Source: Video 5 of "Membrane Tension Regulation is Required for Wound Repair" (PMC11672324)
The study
The authors use a two-photon laser to make a small wound in the plasma membrane of cultured primary human umbilical vein endothelial cells (HUVEC), film the response, and study exocytosis, endocytosis and membrane tension in repair.

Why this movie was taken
It films an exocytosis reporter and an endocytosis marker together in one wounded cell with no inhibitor treatment. TfR-pHuji (red) is transferrin receptor with a pH-sensitive tag that brightens when early endosomes fuse with the plasma membrane. EGFP-Amphiphysin-1 (green) is a mostly cytosolic protein of late-stage clathrin-mediated endocytosis; its puncta are used to mark endocytic events. Single merged panel. The red triangle points to the wound site, circled in the first frame; any white arrows were added by the authors. Frames are about 1.5 s apart; the printed clock (min:s) runs from -00:02 to 02:32, with wounding at 0. Scale bar 10 µm.

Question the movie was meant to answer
After a laser wound, does the signal of either marker change, when and where in the cell, and is there any spatial relation between the two?

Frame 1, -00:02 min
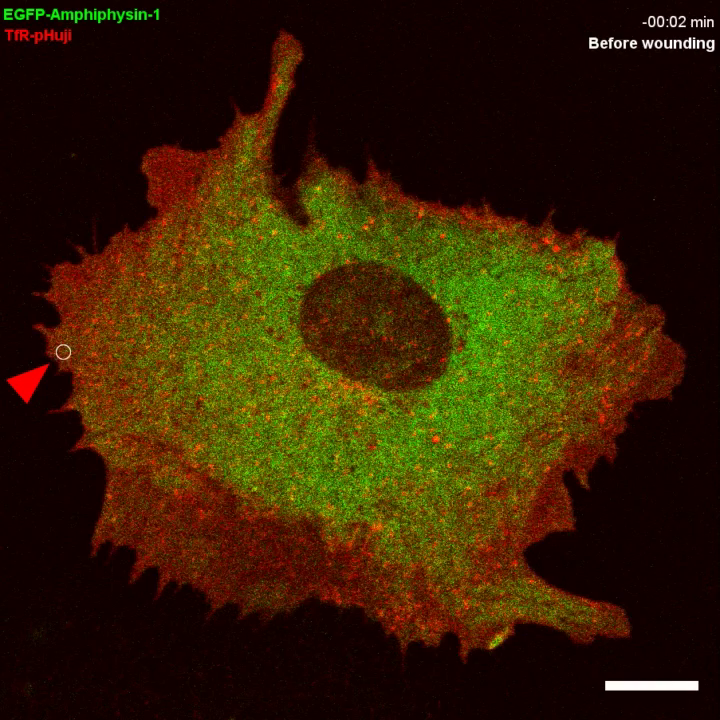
This endothelial cell constantly trades membrane between its surface and its endosomes. Transferrin receptor is taken up through clathrin-coated pits, passes into acidic early endosomes and returns by exocytosis. The pHuji tag is dim in acid and brightens at neutral pH, so it mainly reports receptor exposed at the surface. Amphiphysin-1 binds curved membrane with its BAR domain and helps bring dynamin to the necks of late pits, so it should shift from cytosol to puncta where vesicles are about to pinch off. A laser wound normally lets calcium flood in, which in other cells triggers exocytosis. The experiment asks whether either pathway responds here, and where.

The cell is still intact and at rest. It is well spread, with TfR-pHuji outlining its thin margins and fine spikes, as expected of a surface protein. TfR-pHuji also forms scattered small puncta, probably receptor clustered in pits or in endosomes that are not strongly acidic. Amphiphysin is diffuse, excluded from the nucleus, strongest in the thick cytoplasm around it and weak in the flat lamellae, which hold little cytosol. It shows no conspicuous array of puncta, and neither marker is enriched at the targeted spot on the thin cell edge, far from the nucleus.

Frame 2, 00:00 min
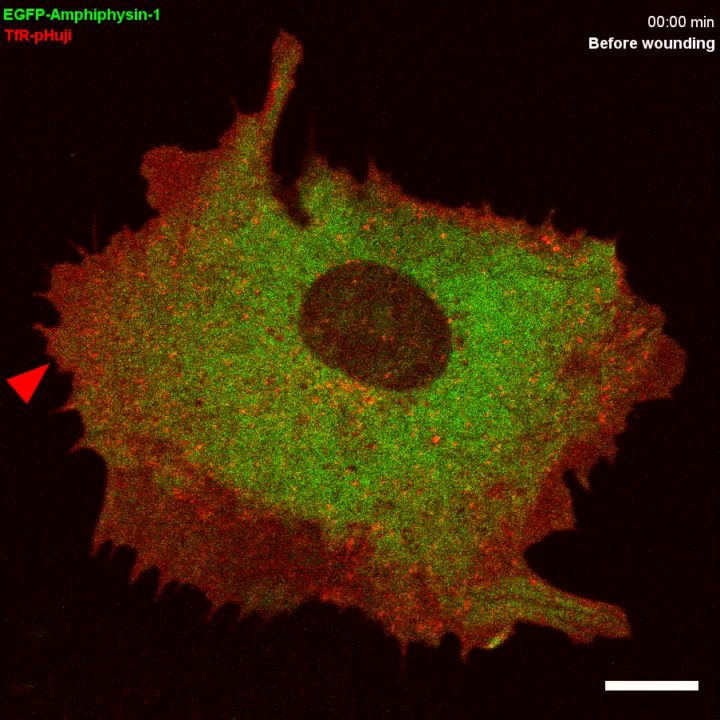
The cell is still unwounded and in its resting state: the frame is labelled as before wounding, and the membrane edge at the target keeps its outline and fine spikes, with neither marker gathering there. Amphiphysin stays dispersed in the cytosol, with no new puncta standing out, so there is no sign of a burst of late-stage endocytosis.

The larger TfR-pHuji puncta, such as the one below the nucleus and the cluster along its lower border, hold their positions, while fainter ones vary no more than the image noise. Persistent spots like these are probably receptor clusters or weakly acidic endosomes rather than fresh fusion events, which should appear abruptly and then fade as receptor spreads into the surface membrane. Constitutive recycling presumably continues, but too sparsely to be resolved over two seconds. This pair of frames therefore sets the baseline that any wound response must exceed.

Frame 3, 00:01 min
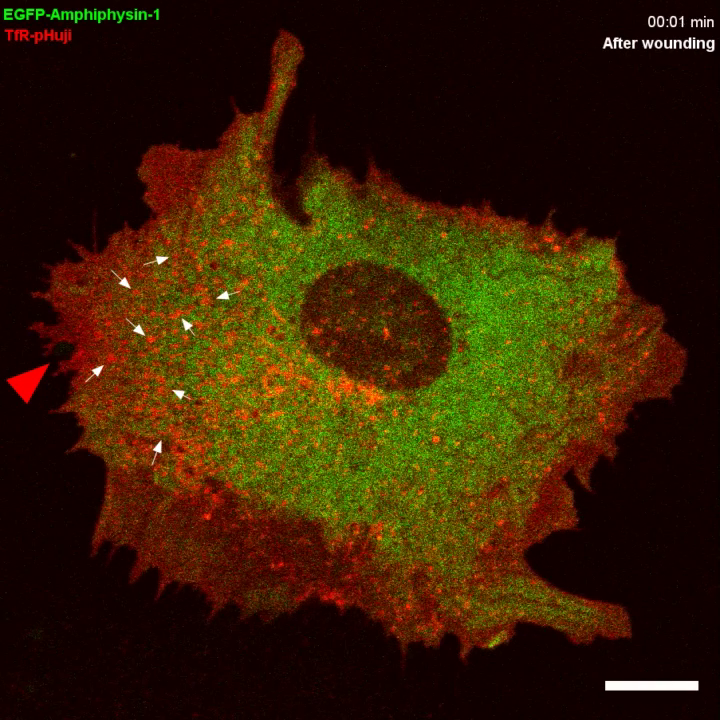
The wound has set off a fast TfR-pHuji response across the wound-facing half of the cell. Within about 1.5 s, the number of bright puncta more than doubles there, most strongly 10-25 µm in from the lesion and reaching the nucleus, while the first few micrometres gain almost none and the far side changes little. Calcium entering at the wound and spreading inward probably triggers early endosomes already near the surface to fuse, since there is little time for long-range transport; in other wounded HUVEC, removing calcium with EGTA abolishes this response (PMC10161044). The receptor's lumenal tag would then meet neutral medium and light up.

The cluster beside the nucleus, already visible at rest, also brightens, so some endosomes may simply have lost acidity without fusing; one frame cannot separate the two. At the lesion, the cell's bright edge already lies about 2 µm further in, behind a dim, ragged patch of damaged membrane.

Amphiphysin forms no matching puncta, so late-stage endocytosis shows no detectable response yet. Its diffuse signal drops most at the injured corner, by more than half within 5 µm of the lesion and about a fifth just beyond, perhaps through cytosol leakage or local thinning. The exocytosis reporter therefore responds first, and well beyond the wound itself.

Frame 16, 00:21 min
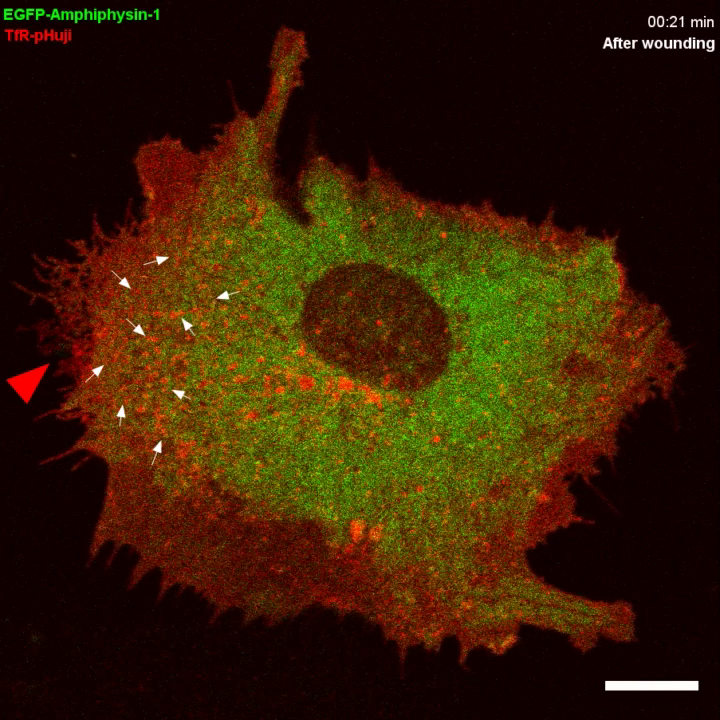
The burst of TfR-pHuji brightening is subsiding but not over, and the injured corner of the cell has been remodelled. Across the wound-facing cytoplasm, many puncta that lit up at 1 s fade gradually over the next 20 s, few clearly new ones replace them, and a little over a third of the extra puncta remain. This fits endosomes that fused early, with receptor then spreading into the surface membrane, although re-acidification or bleaching could also dim them. The cluster near the nucleus keeps most of its gain and its spots become fewer and rounder. These could be neutralised or merging endosomes, or receptor that stays clustered after fusion; this movie cannot tell which. A separate bright pair builds up at the cell's lower lamella border, far from the wound.

The thin margin just above the wound opens into a network and branched fibres, and the opposite margin also becomes spikier. Calcium-driven actomyosin contraction is a plausible cause. At the lesion itself the new edge stays where it formed at 1 s, with the dim remnant stranded outside it. The corner looks rich in TfR-pHuji mainly because it is still short of amphiphysin.

Amphiphysin remains diffuse, without distinct puncta, so any late-stage endocytic response lags exocytosis by more than 20 s.

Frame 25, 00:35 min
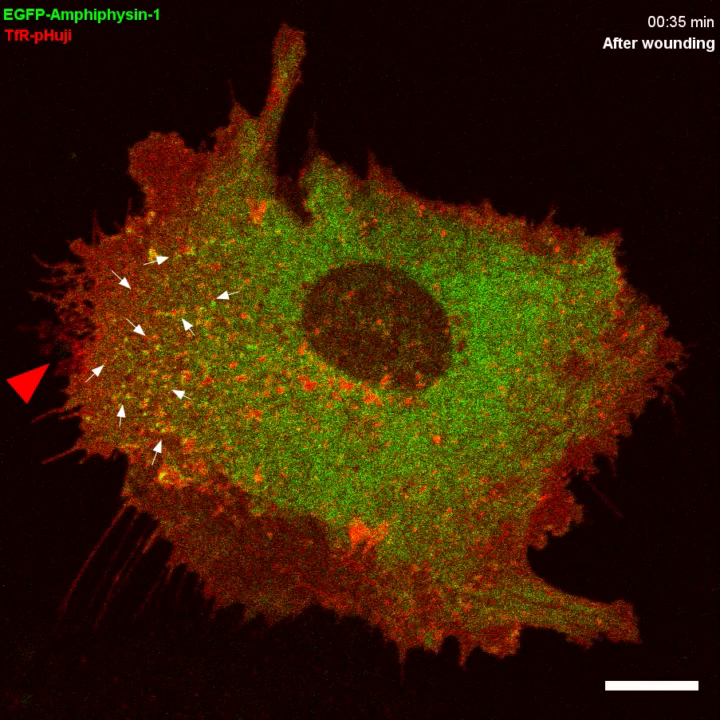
Late-stage endocytosis now switches on in the wound-facing cytoplasm, where TfR-pHuji flared earlier. From about 29 s, amphiphysin gathers into small puncta there, and by 35 s they are several times more numerous than at rest, while it stays diffuse on the far side. About a quarter overlap a TfR-pHuji spot, more than chance would give, suggesting that some membrane is retrieved close to where it was added. TfR-pHuji spots also become slightly more frequent at about 35 s; receptor gathering in the new pits would do this, although bright amphiphysin puncta leaking into that signal in the merged movie could too. The puncta spread well inward rather than massing at the wound edge, so this looks more like regional compensation than removal of the lesion itself. Added membrane may lower tension and ease pit budding; calcium-driven dephosphorylation, known to activate amphiphysin and dynamin at nerve terminals, could contribute.

From about 31 s, the neighbouring lamella retracts several micrometres, leaving long retraction fibres. This probably reflects contraction or lost adhesion and could slacken the membrane further, but the first puncta precede it by about 2 s. Both markers also build up at that lamella's inner border, possibly in folded membrane. Perinuclear TfR-pHuji puncta persist.

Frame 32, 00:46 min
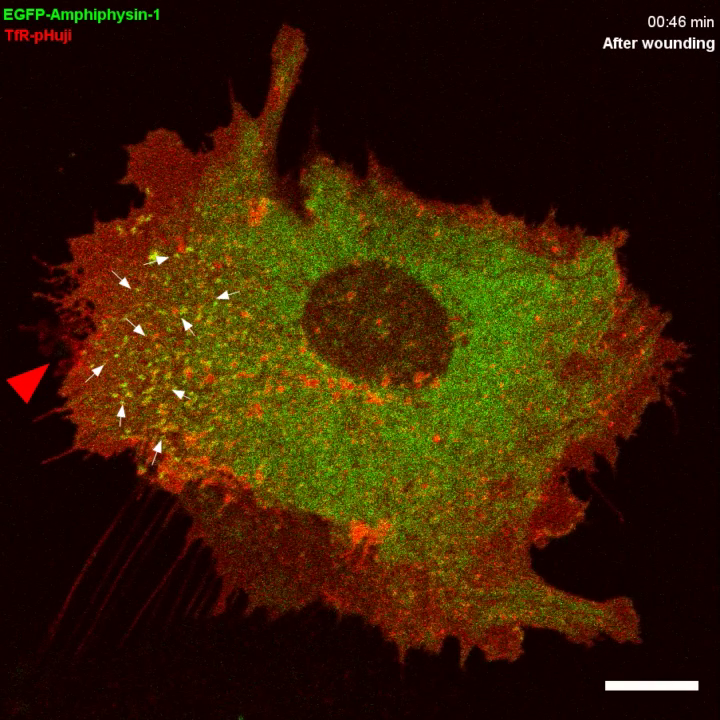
Late-stage endocytosis strengthens and stays polarised toward the wound. Amphiphysin puncta grow sharper and more numerous between the injured edge and the nucleus, and some appear along the upper border of that region, while the far side stays diffuse. Some look elongated, possibly amphiphysin coating stretched vesicle necks or short tubules, or simply adjacent pits blurred together. Several hold position for a few seconds, as expected of pits anchored at the membrane, but persistence alone does not show that vesicles have pinched off.

Most puncta now stand apart from TfR-pHuji spots, and the spots that lit up at 1 s have faded. Retrieval therefore shares the region of the earlier exocytosis, but this does not show that the same membrane is being recovered.

The neighbouring lamella retracts further, mostly by about 42 s, drawing out its adhesive fibres. TfR-pHuji thickens along its inner border, probably as membrane folds or crowds there. Elsewhere the cell is already re-spreading. Just below the lesion the spiky margin fills into a smooth lobe, and parts of the upper wound-side margin and the opposite margin fill in by 1-1.5 µm. Contraction is thus probably easing as protrusion resumes, while the new edge at the lesion stays put.

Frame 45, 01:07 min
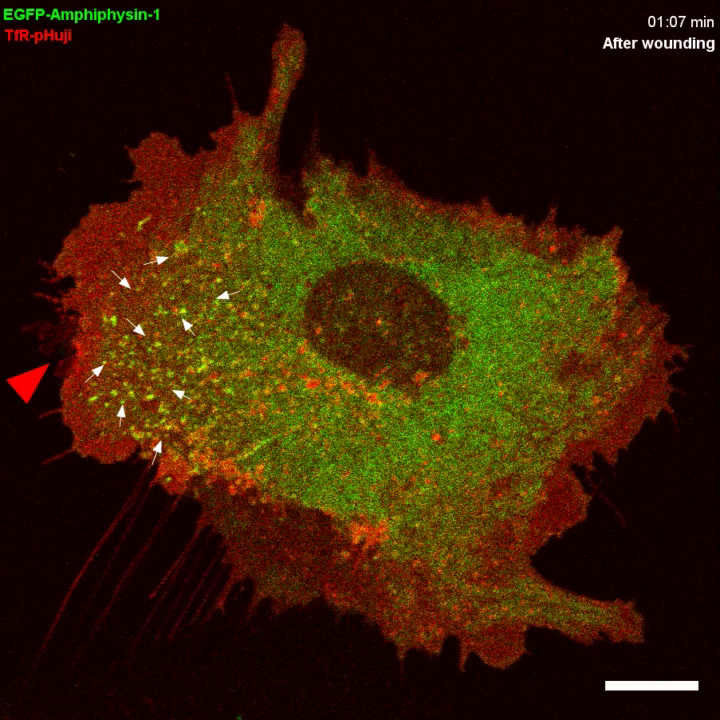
Late-stage endocytosis is sustained on the wound-facing side, and amphiphysin now also marks elongated membrane. Its puncta become both more numerous and brighter, up by about a quarter since 0:46. From about 53 s a rod forms between the wound and the nucleus, reaches 2-3 µm by 1:00, then shrinks. A second appears near the lower border at about 1:00 and lengthens inward into a thin, straight line of 4-5 µm. These are probably surface tubules coated through amphiphysin's BAR domain. They would form if slack membrane invaginates faster than dynamin cuts it, although overexpressed amphiphysin can itself promote tubulation.

Meanwhile the margins flanking the wound keep re-spreading. The network above the wound begins to fill in and smooth lobes advance 1-2 µm over their retraction fibres. This suggests that actin-driven protrusion is active again, so the cell's edge is functional, though sealing itself is not reported here. At the lesion the edge does not advance; TfR-pHuji now brightens along it, behind the stranded remnant, probably as membrane folds or crowds at the new margin.

TfR-pHuji shows no second burst, and its perinuclear spots continue to dim slowly. Endocytosis thus outlasts the detectable exocytic response.

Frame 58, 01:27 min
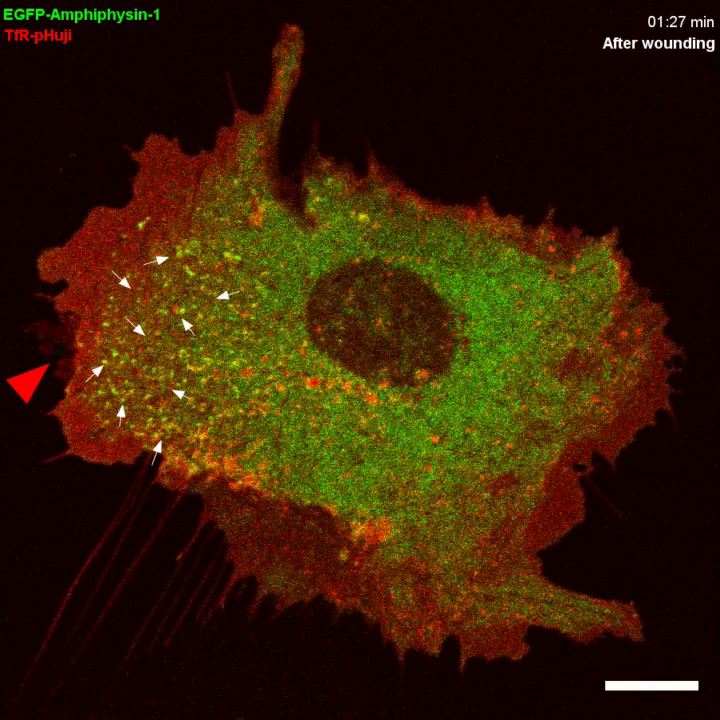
The cell is still retrieving membrane on its wound-facing side, and its amphiphysin-coated tubules now prove to be short-lived. The straight tubule near the lower border lengthens to roughly 7 µm by 1:13. At 1:16 a gap divides it into a bright inner and a dimmer outer piece; the inner piece is gone by 1:18 and little is left by 1:21. A second tubule alongside it reaches 5-6 µm at 1:18, then breaks up and is gone by 1:27. Others appear between the wound and nucleus and near the upper border at about 1:16-1:24, then shrink to short remnants by 1:27. Dynamin probably severs them, and a gap opening partway along fits that, but coat loss, retraction or movement out of focus would look similar. Amphiphysin puncta stay nearly as numerous as at 1:07 and dim only slightly, so retrieval has reached a plateau.

The wound-side lamella keeps re-spreading: lobes flanking the lesion advance about 1-1.5 µm, while the edge at the wound itself stays notched. Protrusion has therefore recovered around the injury but not at it. From about 1:21 a thin rim of amphiphysin appears along this new edge. TfR-pHuji shows no new burst, and its perinuclear and lower-border clusters largely persist.

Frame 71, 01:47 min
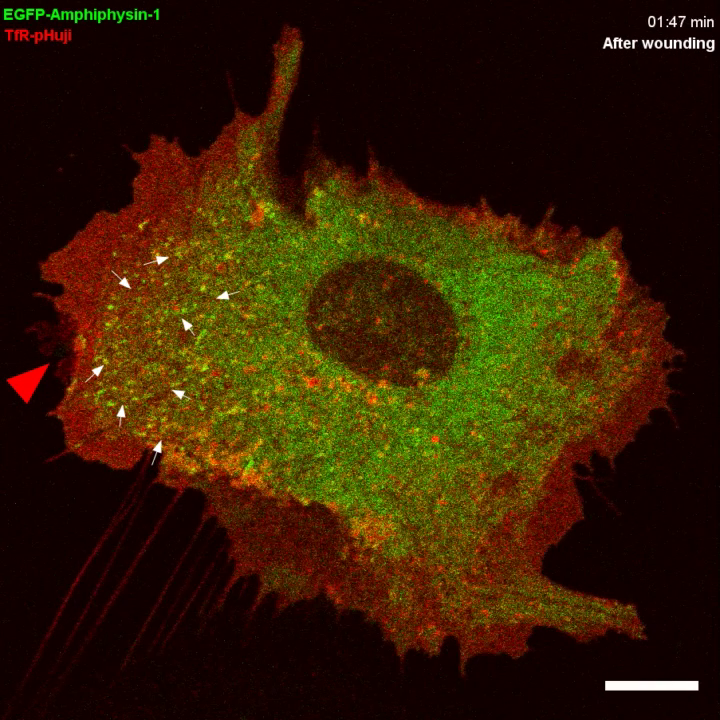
The cell is still retrieving membrane on the wound-facing side, and late-stage endocytosis holds its plateau until about 1:40 before the first sign of decline. Amphiphysin puncta remain there and not on the far side; by 1:47 they are only about a tenth fewer and little dimmer. Coated tubules still form, now mostly 2-3 µm long. One near the upper border at 1:30 is gone by 1:33, and another between wound and nucleus lasts from about 1:38 to 1:44 before new short ones appear elsewhere. Shorter tubules could mean that scission is catching up with invagination, or that less slack membrane remains.

Amphiphysin also gathers along the notched wound margin, as a thin rim with one or two bright, elongated spots that are clearest at about 1:39-1:44. TfR-pHuji is bright along the same edge. This could be a fold or ruffle at the scarred edge, or late endocytosis now reaching it; the frames do not separate these.

The wound-side lamella stops advancing and in places draws back slightly, so re-spreading has ended. TfR-pHuji shows no new burst, and its lower-border cluster dims and spreads out while perinuclear spots persist.

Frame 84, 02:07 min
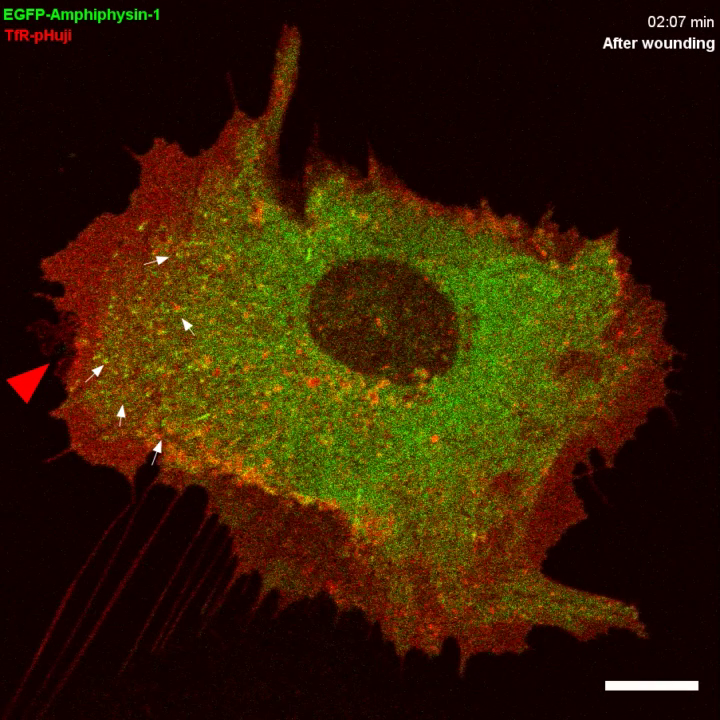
Late-stage endocytosis keeps winding down on the wound-facing side, without stopping. Amphiphysin puncta grow sparser and fainter against the cytosol, although they still outnumber those on the far side. The cell still forms coated tubules, but they are few and brief: one of about 2-3 µm at the lower border is clear at 1:50 and largely gone by 1:53, and by 2:07 only isolated rods of 1-2 µm remain. One of these lies beside the nucleus, so residual retrieval is not confined to the injured margin. As calcium and excess membrane return toward baseline, fewer pits would probably reach the amphiphysin stage, but neither is measured here, and some bleaching could add to the fading.

TfR-pHuji shows no second burst, and its perinuclear spots persist, which supports a stable endosomal pool. At the lower border its signal narrows into a thinner band, perhaps as folded membrane flattens. The lamella just below the wound creeps forward roughly 1 µm, while the wound edge stays notched.

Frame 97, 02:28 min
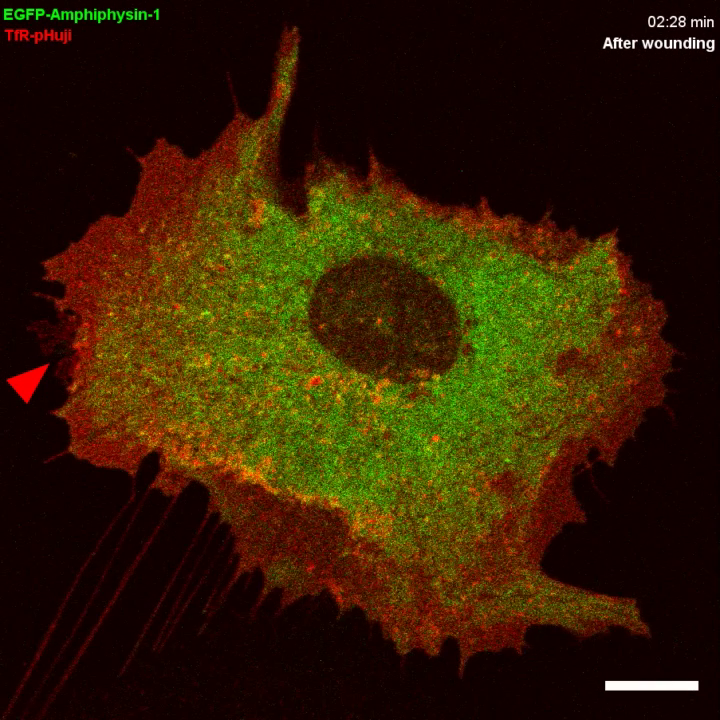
Late-stage endocytosis declines further on the wound-facing side without yet reaching its resting level. Amphiphysin puncta are sparser and fainter by 2:28, at under half their peak number but still clearly more than on the far side. The cytosolic signal there looks more even, as expected if amphiphysin is leaving pits and returning to the cytosol, though bleaching may add to the fading.

The cell can still form tubules, but only singly and briefly. The rod noted at 2:07 lengthens to about 2.5 µm by 2:11 and is a faint remnant by 2:14; another, nearer the nucleus, reaches about 2 µm at 2:25 and is a short remnant by 2:28. Some membrane is therefore still invaginating, and rapid loss fits scission, although coat release would look the same.

TfR-pHuji shows no second burst, its perinuclear spots persist, and the notched margin barely moves. The response thus runs as one fast, early exocytic wave followed by slower endocytosis across the same wound-facing region, easing over about two minutes. That order fits compensatory retrieval but does not prove it, nor does it show when the wound sealed.

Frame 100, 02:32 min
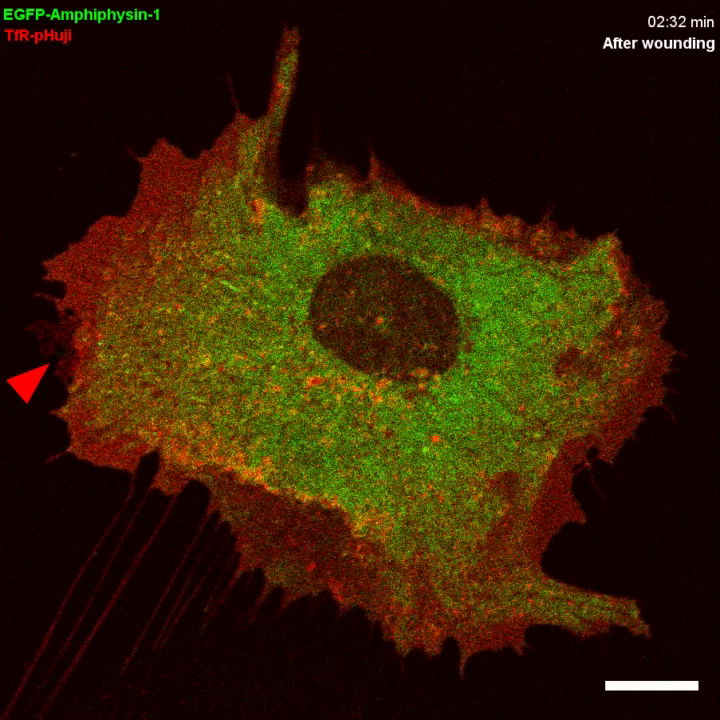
The cell is still retrieving a little membrane as the recording ends, so late-stage endocytosis has eased but not stopped. Between the wound and the nucleus, amphiphysin forms one new rod of about 2 µm by 2:32, close to where earlier tubules arose. It is probably another coated invagination, but its fate lies beyond the movie. Puncta elsewhere on that side stay sparse and faint, and a small amphiphysin spot beside a persistent TfR-pHuji spot below the nucleus is too isolated to suggest coupling.

TfR-pHuji shows no new burst. Its perinuclear spots hold their positions, as expected of a stable endosomal pool, and the notched wound margin does not move. The two responses therefore share the wound-facing region but differ in timing: exocytosis peaks within seconds, whereas endocytosis starts near 29 s and is still fading at 2.5 min. Whether this retrieval helps seal the wound or only restores surface area cannot be decided without blocking it.

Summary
This endothelial cell balances its surface area by fusing endosomes with the plasma membrane and retrieving membrane through coated pits. Before wounding, TfR-pHuji shows the margins and sparse stable puncta, while amphiphysin is diffuse in the cytosol. By 1 s after wounding, TfR-pHuji puncta more than double across the wound-facing cytoplasm, most strongly 10-25 µm from the lesion and as far as the nucleus. Calcium entry probably triggers this exocytosis; in other wounded HUVEC, EGTA abolishes it (PMC10161044). The puncta fade over the next half minute or so, with a little over a third of the gain left at 21 s. At the lesion a new edge forms about 2 µm inward within 1.5 s, leaving a dim remnant outside, and the margin just above opens into branched fibres.

Amphiphysin puncta first appear at about 29 s in the same wound-facing cytoplasm, are numerous by 35 s, peak at about 1:00-1:15 and hold a plateau to about 1:40; short-lived tubules join them from about 53 s. The lamella below the wound retracts from about 31 s, whereas other margins, including those flanking the wound, re-spread from about 0:35-0:46 until about 1:30, leaving a notch at the lesion. Endocytosis then wanes, but at 2:32 puncta are still two to three times as frequent as at rest. The sequence fits compensatory retrieval of added membrane, but calcium and tension are not measured here, and sealing is not shown.

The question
Both markers respond, in sequence and in a shared region. TfR-pHuji rises at 1 s, before any amphiphysin response, and is subsiding at 21 s; amphiphysin puncta follow from about 29 s, are clear at 35 s, strong from 46 s to about 1:40, and sparse by 2:28. Both spread through the wound-facing cytoplasm rather than massing at the lesion, and the far side changes little. About a quarter of early amphiphysin puncta overlap a TfR-pHuji spot, more than chance.

The movie answers timing and regional overlap clearly, but spot-by-spot coupling only partly: the early TfR-pHuji spots are fading by then, bright amphiphysin puncta may leak into the TfR signal of this merged movie, and this is one cell without an unwounded control. It cannot show causation. HUVEC wounded this way usually reseal within 30 s (PMC10161044), and in another cell of this study entry of the wound dye FM4-64 levels off by about 25 s, well before its amphiphysin puncta rise at about 1 min. Most of the endocytosis here therefore probably follows sealing, although sealing was not measured in this cell.

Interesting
1. Amphiphysin-coated tubules up to about 7 µm long form, break up and vanish within seconds (about 1:00-1:27). Slack membrane may invaginate faster than dynamin cuts it. The tubules are clear; this cause is tentative, since overexpressed amphiphysin can itself tubulate membrane. Test with endogenously tagged amphiphysin, labelled dynamin, a surface dye and dynamin inhibition.

2. The TfR-pHuji cluster beside the nucleus is visible before wounding, brightens at 1 s and fades much more slowly than the peripheral puncta, remaining slightly above rest at 2:32. Some of it may be endosomes that lost acidity without fusing, so not all of the early signal need be exocytosis. This is tentative: in earlier work, acidic buffer applied just after wounding quenched the clusters formed with a similar TfR reporter, placing them at the surface (PMC10161044). Test by repeating that quench while following the perinuclear cluster, or with a fusion block.

3. The lamella below the wound retracts several micrometres from about 31 s, while the other wound-side margins begin to re-spread seconds later. Contraction or lost adhesion could lower tension locally and promote endocytosis, although the first puncta slightly precede it. The retraction is certain; the link is speculative. Test with myosin inhibition and a membrane-tension probe.

